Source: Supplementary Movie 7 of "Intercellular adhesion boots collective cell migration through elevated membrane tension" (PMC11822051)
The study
The authors use MDA-MB-231 human breast cancer cells, which lack E- and N-cadherin and adhere weakly to each other. A stable line (Cph1-PM-MDA) carries an artificial adhesion protein on its surface, without an intracellular domain to link it to actin. With its cofactor PCB, it joins neighbouring cells under red light and releases them under far-red light. The authors ask how such adhesions affect migration.

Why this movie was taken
It is a wound-healing assay with 50 µM oleic acid, a fatty acid that inserts into the plasma membrane and is used here to raise membrane tension directly. Left panel: far-red light (adhesions off). Right panel: red light (adhesions on). Both are phase contrast with a 10× objective, with no fluorescent marker; grey levels show cell outlines only. The scratch was made with a pipette tip 4 h before imaging, and oleic acid stayed in the medium. Per the methods, one image every 10 min for 16 h; no clock is printed. White bar 100 µm.

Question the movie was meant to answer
With oleic acid present, how do the cells move with the artificial adhesions off or on, in speed and in coordination?

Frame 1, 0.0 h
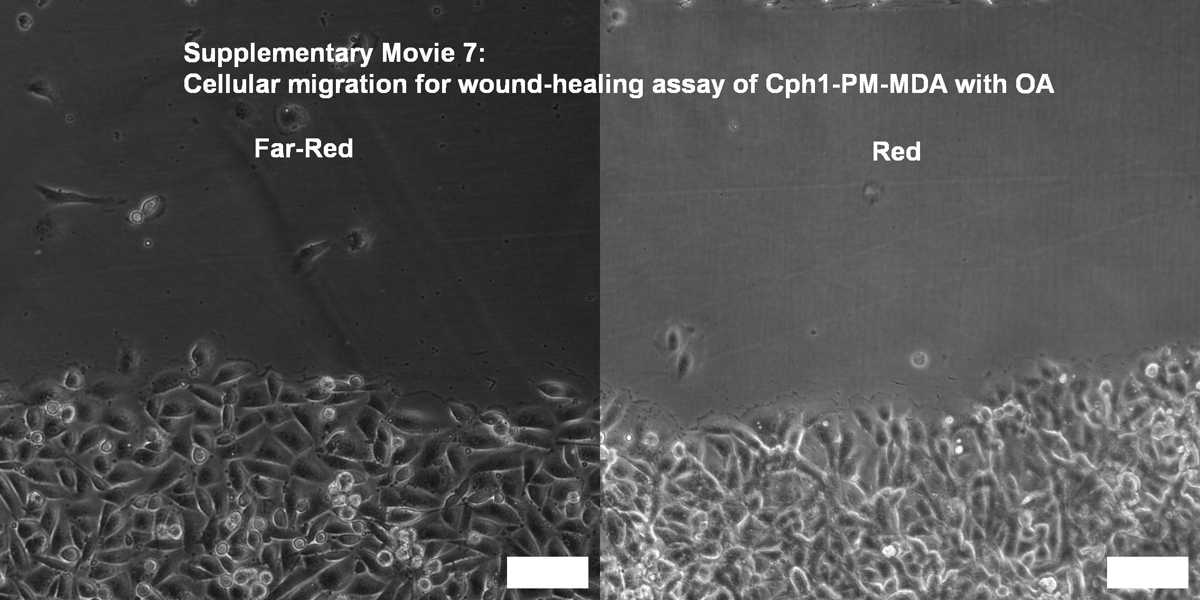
These MDA-MB-231 cells are mesenchymal-like breast cancer cells that normally crawl by pushing out actin-driven lamellipodia, gripping the substrate through integrins and contracting their rear. Without E- or N-cadherin they hold each other weakly, so a wounded sheet tends to advance as loosely associated individuals. Here Cph1 on the cell surface can link neighbours under red light and release them under far-red, but it has no intracellular tie to actin. Any effect on migration must therefore arise other than by direct coupling to the cytoskeleton, possibly through the membrane. Oleic acid, used to raise membrane tension in both conditions, tests whether tension alone can change migration and whether adhesion still adds anything.

Four hours after scratching, both sheets border a wide, nearly empty gap. In far-red, spindle-shaped and polygonal cells point in many directions; several front cells lie along the wound, while at least one spreads a broad, thin lamella into it, so protrusion has probably begun. A few stray cells sit in the gap. In red, the sheet looks more tightly packed, with some cells near the front elongated toward the gap. That could reflect adhesion, but also seeding density or contrast, and a still frame shows neither speed nor coordination.

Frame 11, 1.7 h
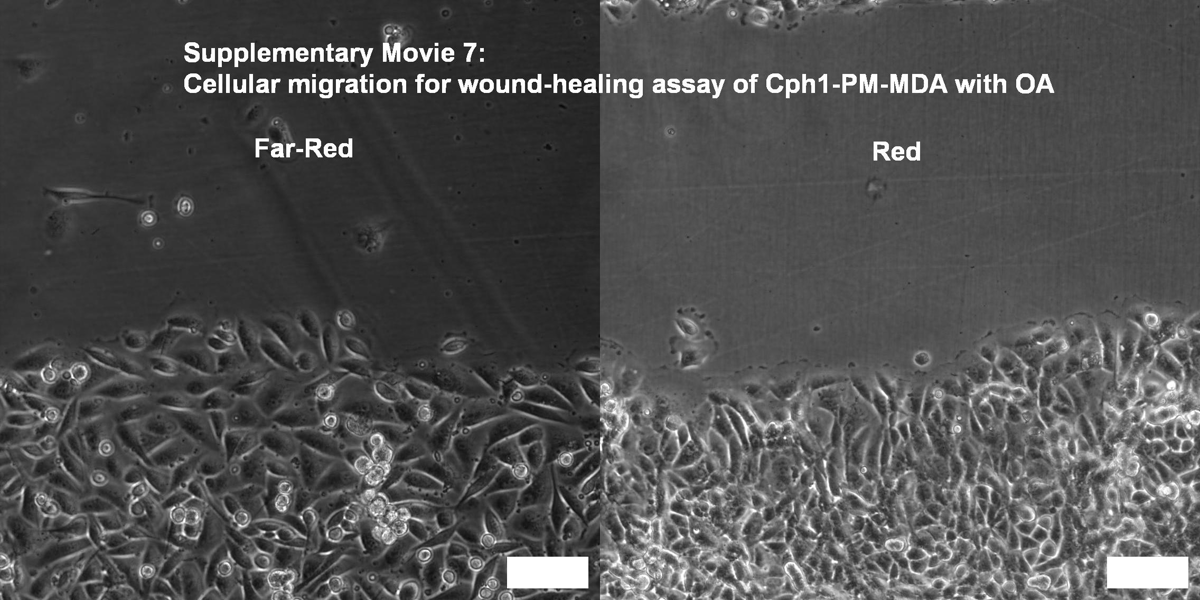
Both sheets are now advancing by a few tens of micrometres into the wound, so oleic acid has not stopped crawling in either condition. In far-red, the front moves unevenly: cells on one side form a bulge, and several formerly lying along the wound are replaced by or turn into spindles pointing outward, while others farther along still lie parallel to the edge. Neighbours keep changing position and angle, as expected of weakly bound cells steering their own protrusions. One stray cell rounds up, re-elongates, then crawls back to meet the bulge, so part of that forward position comes from a cell arriving from the gap.

In red, the front advances as a more continuous band, with adjacent cells still elongated toward the gap, and the opposite margin enters view. That fits adhesion helping neighbours keep a shared direction, but the tighter packing could do the same. The two speeds are not clearly different yet.

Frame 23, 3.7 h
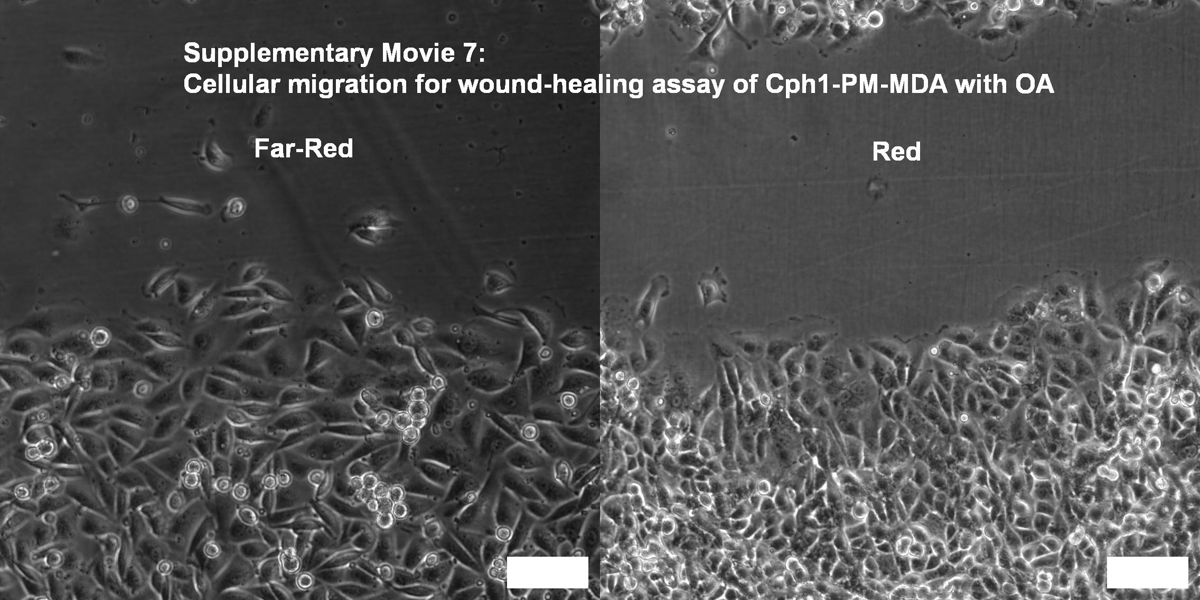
Both sheets keep crawling, and their fronts advance at broadly similar speeds: the far-red front gains roughly 45-60 µm in two hours and the red front about 30-50 µm, too close to rank. They differ more in how cells move together. In far-red, the front loosens. Cells leave the bulge singly or in short files, then several turn oblique or parallel to the wound edge, so direction is gained and lost cell by cell. Both layers flow toward the wound, fastest near the free edge (about 17 µm/h in far-red, 15 in red) and at 6-8 µm/h deeper in. Since the start, far-red cells behind the front have moved faster overall (about 17 versus 12 µm/h), but regions about 50 µm apart share less of their motion (correlation 0.39 versus 0.67). Rounded clumps in far-red follow unevenly: the one nearer the front drifts forward while the deeper one stays put, so they probably sit loosely on the sheet.

In red, the main front stays closed, and many cells behind it remain elongated toward the gap, consistent with adhesion limiting escape and sharing direction, although crowding remains an alternative. Cohesion is incomplete: two cells ahead of the front round up, re-spread and separate, and the opposite margin sends out individual spindles. Actin-driven crawling can evidently still pull some cells apart.

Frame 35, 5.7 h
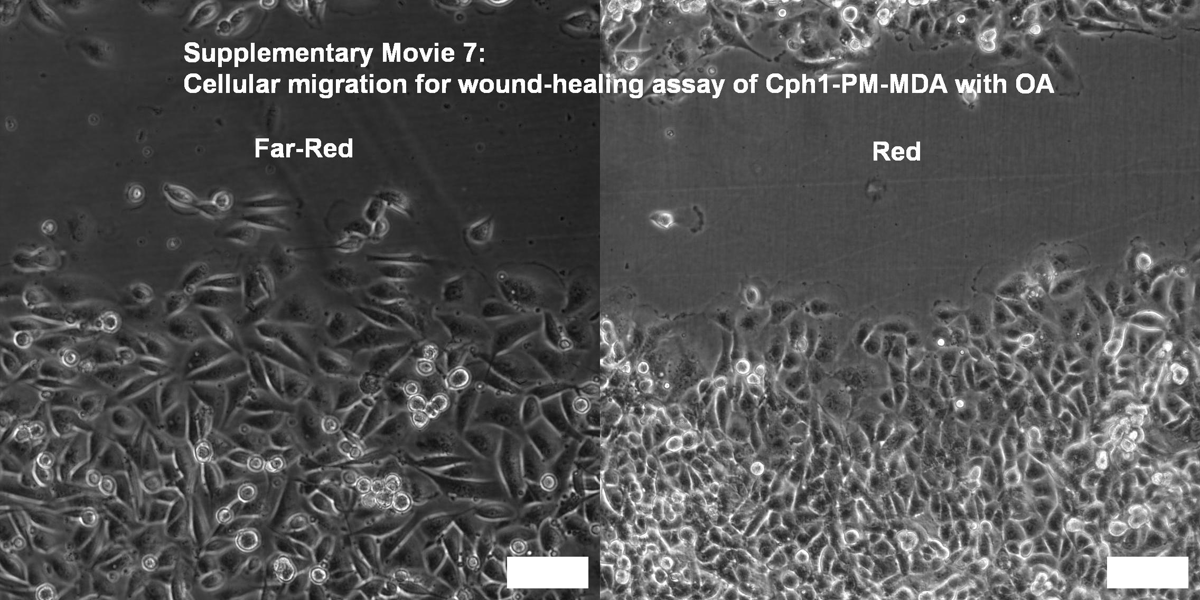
The far-red cells go on scattering from their front: spindles leave the bulge and reach the strays in the gap, but many lie parallel to the wound edge, so their movement adds little to closure. The continuous far-red front advances roughly 35-50 µm and the red front about 30-35 µm, so far-red may be slightly ahead, though its ragged edge makes ranking uncertain. Behind both fronts the layer still moves as well as reshuffles: far-red cells drift toward the wound at about 16 µm/h near the edge and 9 deeper in, red cells at about 11 and 4. The far-red clumps advance only about 10 µm in these two hours, less than the sheet beneath them, and the nearer one loosens and splits; they are therefore loosely held and do not report sheet flow.

In red, one of the two detached cells hardly advances and the sheet catches up with it. The other crawls about 100 µm behind a crescent-shaped lamella, later turned sideways, so a cell free of neighbours can outpace its sheet despite oleic acid. The red front stays mostly closed, but its cells spread and look less elongated toward the gap, probably because density is falling there.

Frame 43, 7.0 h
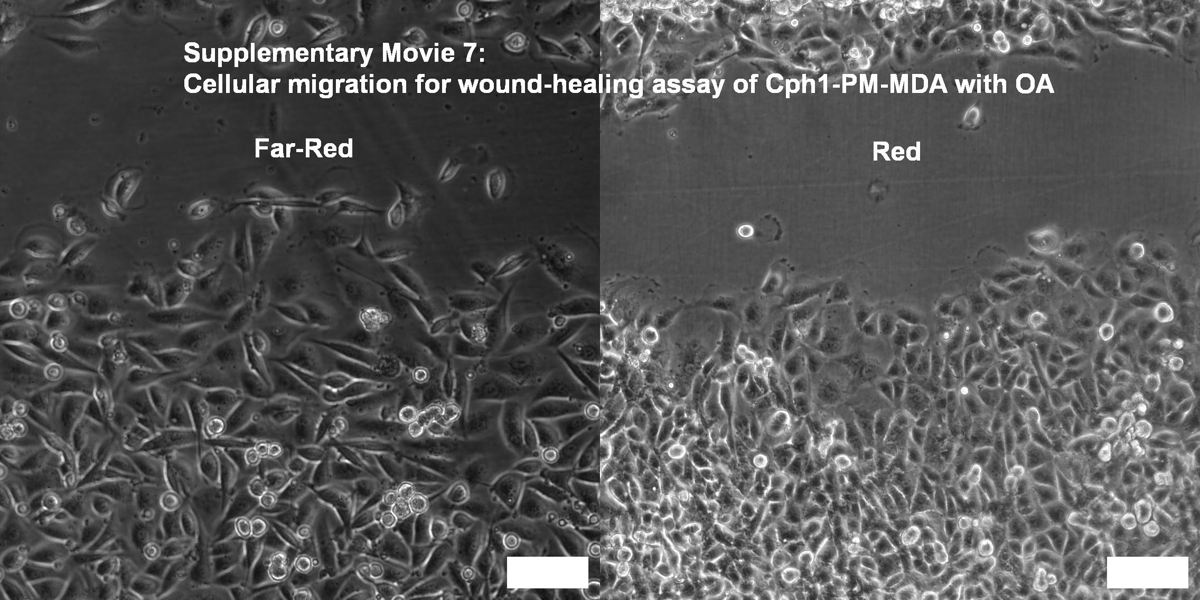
Far-red cells keep spreading out ahead of their sheet, and many now lie end to end. Several become a loose file parallel to the wound edge, joined at their tips or by thin processes. With Cph1 off, this may be brief contact or contact guidance rather than stable adhesion, and it adds little to closure. The thinning zone behind still moves forward, roughly 20-30 µm. Both floating clumps make no clear headway, again failing to follow the sheet. One flat cell near the front rounds up within 10 min, stays smooth and round for one more frame, then pinches into two bright bodies with blebs around them and becomes a blebbed cluster. That order is what a dividing cell would show, with blebbing as its cortex contracts around cytokinesis; damage is less likely but not excluded yet.

The red sheet remains closed but gains only about 15-20 µm, so far-red may be ahead here, although its ragged front makes ranking uncertain. The free red cell crawls about 100 µm along the wound behind its persistent lamella; another leaves the opposite margin, then stalls. Fast crawling thus remains possible with oleic acid; neighbours, through adhesion or crowding, probably limit the sheet.

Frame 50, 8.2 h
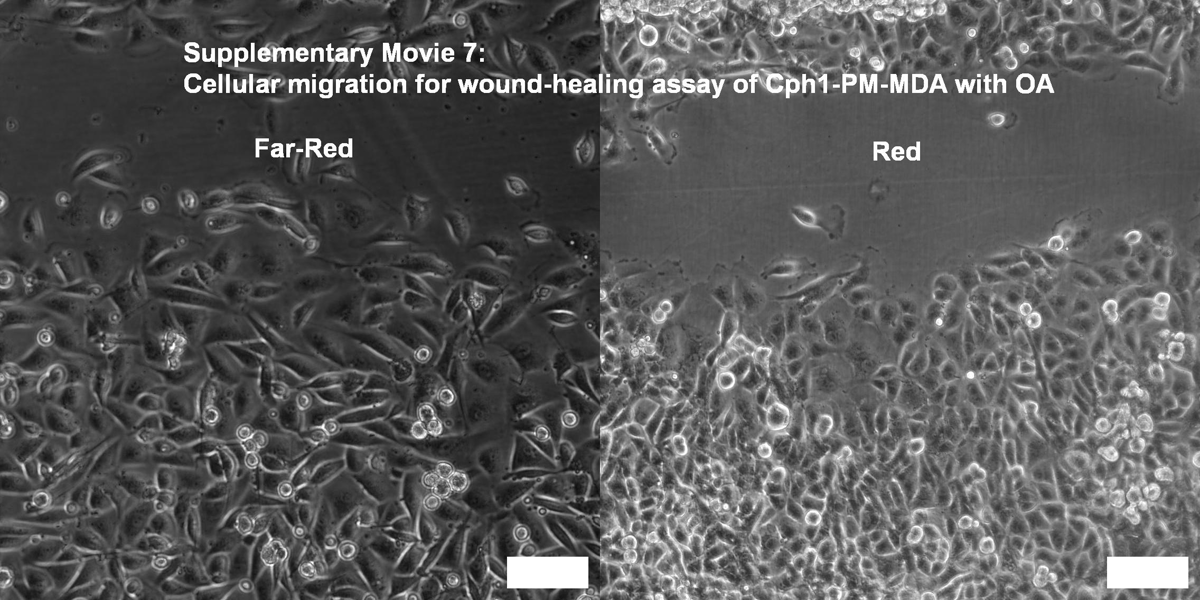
The far-red leading cells regroup rather than push farther: the end-to-end file breaks up, several members lie side by side, and the thinning zone behind reaches them, gaining perhaps 20-30 µm. Such short-lived contacts support brief encounters rather than stable adhesion with Cph1 off. Two far-red strays crawl about 80 and 115 µm, mostly along the wound, much like the free red cell (about 75 µm behind its lamella). Cells without neighbours thus travel fast under either light, with little effect on closure.

The red sheet stays closed but gains only about 15-20 µm, and a few spindles now lie obliquely along its front, so cohesion does not ensure a shared heading. A red front cell rounds up and becomes a doublet, a likely division that briefly removes a crawler.

In far-red, the blebbed cluster smooths into a doublet within 10 min. A single bright round cell is then left beside a flat one, and within about an hour that round cell flattens too, leaving two elongated neighbours where the cluster had been. Division followed by one daughter spreading before the other is therefore the likeliest reading, although overlap with existing cells leaves their origin uncertain.

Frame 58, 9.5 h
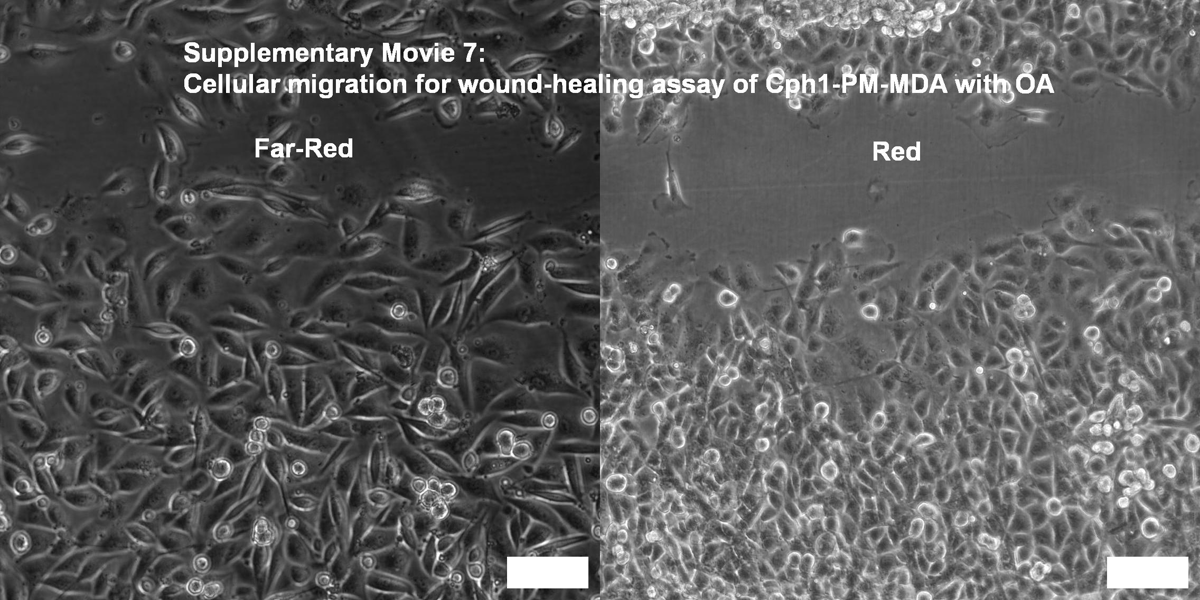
The far-red wound now narrows from both sides while its front consolidates. Cells fill the spaces behind the leading spindles, moving the denser zone forward roughly 20-30 µm, and more opposite-margin cells approach. Many leading cells still lie along the wound, but farther back several spindles become parallel and point toward it. Local alignment can therefore arise with Cph1 off, probably through crowding or contact guidance. Deeper in this sheet, one cell rounds up and becomes a doublet within about an hour, a likely division, so proliferation may add a little to filling.

The red sheet stays closed and gains perhaps 15-30 µm, with broad lamellae along parts of its edge; any far-red speed advantage is unclear here. Its free cell loses its lamella, rounds up for a while, then re-spreads as a single cell almost at the sheet front. Its directional persistence was therefore temporary. An opposite-margin spindle extends into the gap, showing again that red-light cohesion is incomplete.

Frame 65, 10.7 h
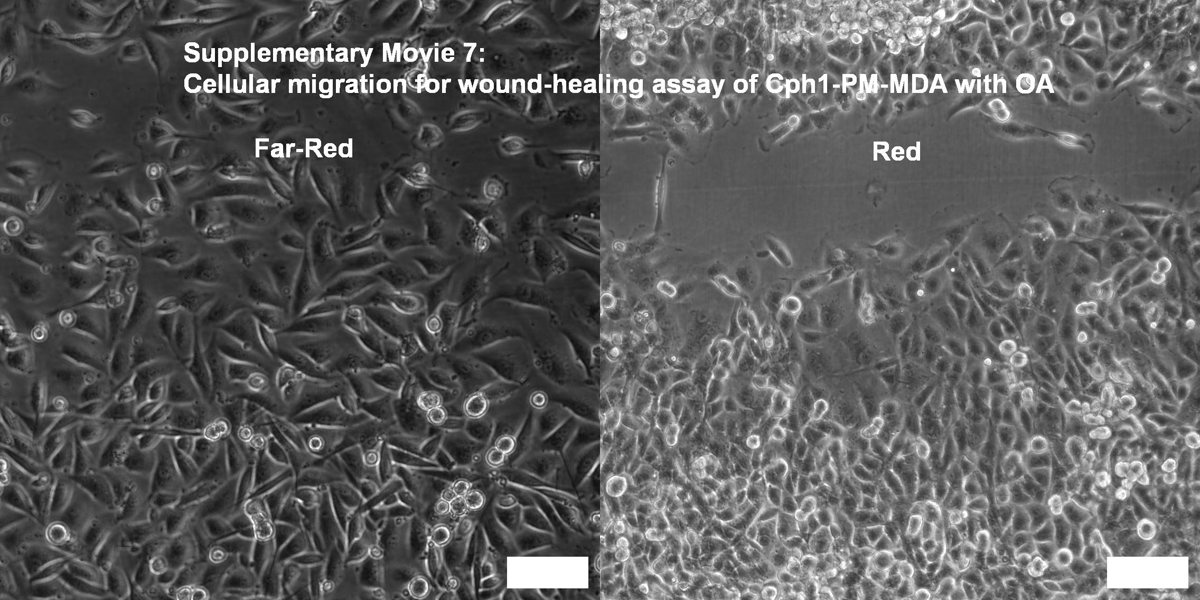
The far-red cells keep closing the gap by rearranging as individuals. The leading file lying along the wound breaks up, several members turn oblique or point into the gap, and followers fill in behind, advancing the dense zone roughly 30-40 µm. The parallel spindles noted farther back disperse within about an hour: some shorten or round up while neighbours spread flat. Their alignment was therefore brief, as expected if crowding rather than stable adhesion produced it. Deeper in the sheet, another cell rounds up and stays round, perhaps entering mitosis.

The red sheet stays closed but gains only about 10-20 µm, so far-red is probably ahead here. The formerly free cell re-elongates along the edge and merges with the front, and several neighbours also lie along it. Meanwhile the opposite-margin spindle shortens, then stretches to about 110 µm and nearly bridges the gap, and another extends behind a broad leading lamella. Individual protrusion thus remains vigorous with oleic acid, although adhesion or crowding probably still restrains the sheet.

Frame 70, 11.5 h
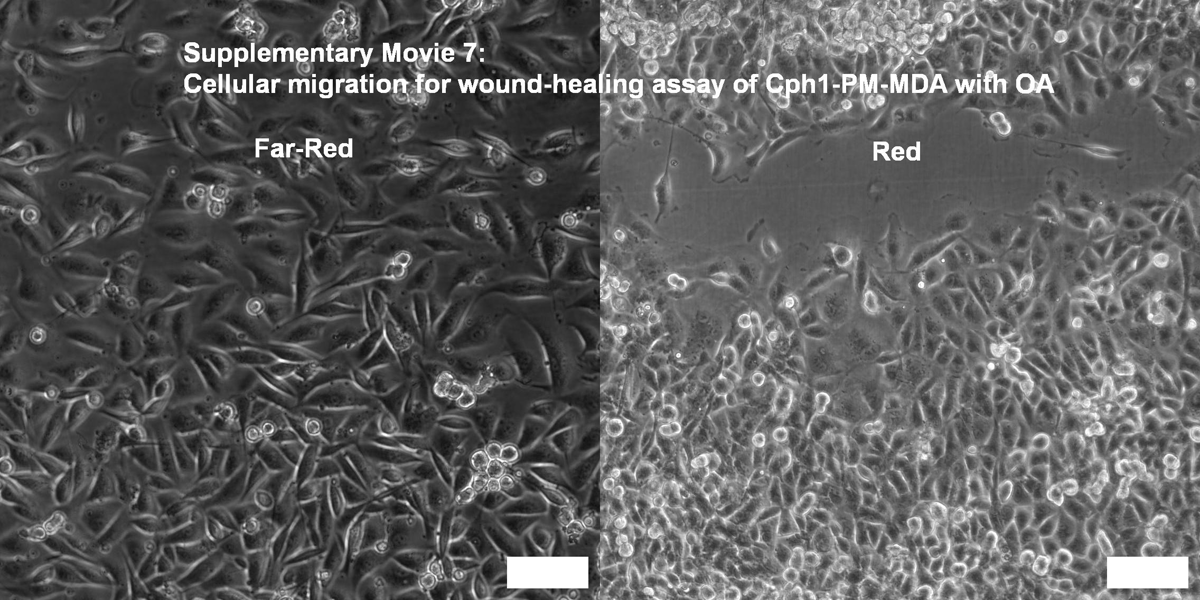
The far-red sheet keeps filling the wound by cell-by-cell exchange. Followers occupy spaces behind the leading spindles, and the denser zone gains perhaps 20-30 µm, while many front cells still lie along the wound. Farther back, spindles that had dispersed now form a new, fan-like bundle, so local alignment comes and goes with Cph1 off, favouring crowding over stable adhesion. Behind the front, a tapered cell rounds up and becomes a doublet within about 30 min, a likely division. A round cell beside the nearer clump also splits, but one part turns ragged and granular, so division with blebbing and damage are both possible.

The red sheet stays closed and gains only about 10 µm, although one front spindle now points into the gap. The near-bridging cell shortens its body but keeps a long, thin process toward the opposite margin, perhaps held by residual attachment. Another spindle crawls roughly 40 µm along the gap, and a neighbour of the bridging cell spreads a broad lamella. Slow closure therefore does not reflect a loss of individual motility.

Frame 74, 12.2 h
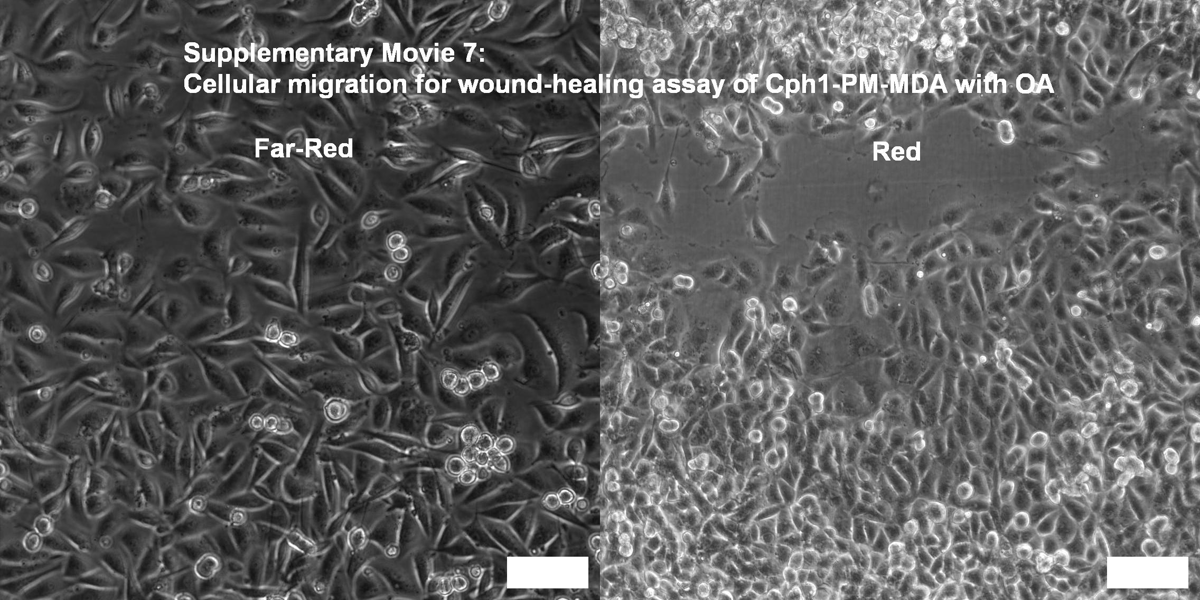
The far-red cells now fill the wound by scattered rearrangement, with cells from both sides so interspersed that a single front is hard to measure. The fan-like bundle loosens, leaving a few spindles, including a close pair still pointing toward the wound, which again fits short-lived alignment with Cph1 off. Open patches persist behind the front beside a broad, crescent-shaped cell that hardly moves, so spreading does not guarantee crawling. Deeper in, a cell rounds up and becomes a doublet within about 30 min, a likely division. The ragged body beside the nearer clump becomes smooth and round, making transient blebbing likelier than the damage suggested earlier.

The red sheet stays closed and gains little, at most about 10 µm, and its gap-pointing front spindle loses that shape. The gap nevertheless shrinks, because cells at its edges act individually. One cell ahead of the sheet elongates and crawls roughly 25 µm into the gap, and opposite-margin cells push broad, crescent-shaped lamellae into it. The near-bridging cell has let go of the sheet side but keeps a thin process about 60 µm long back to the opposite margin, as if its rear still holds on there. Individual motility with oleic acid thus still exceeds sheet advance; adhesion or crowding could explain that restraint.

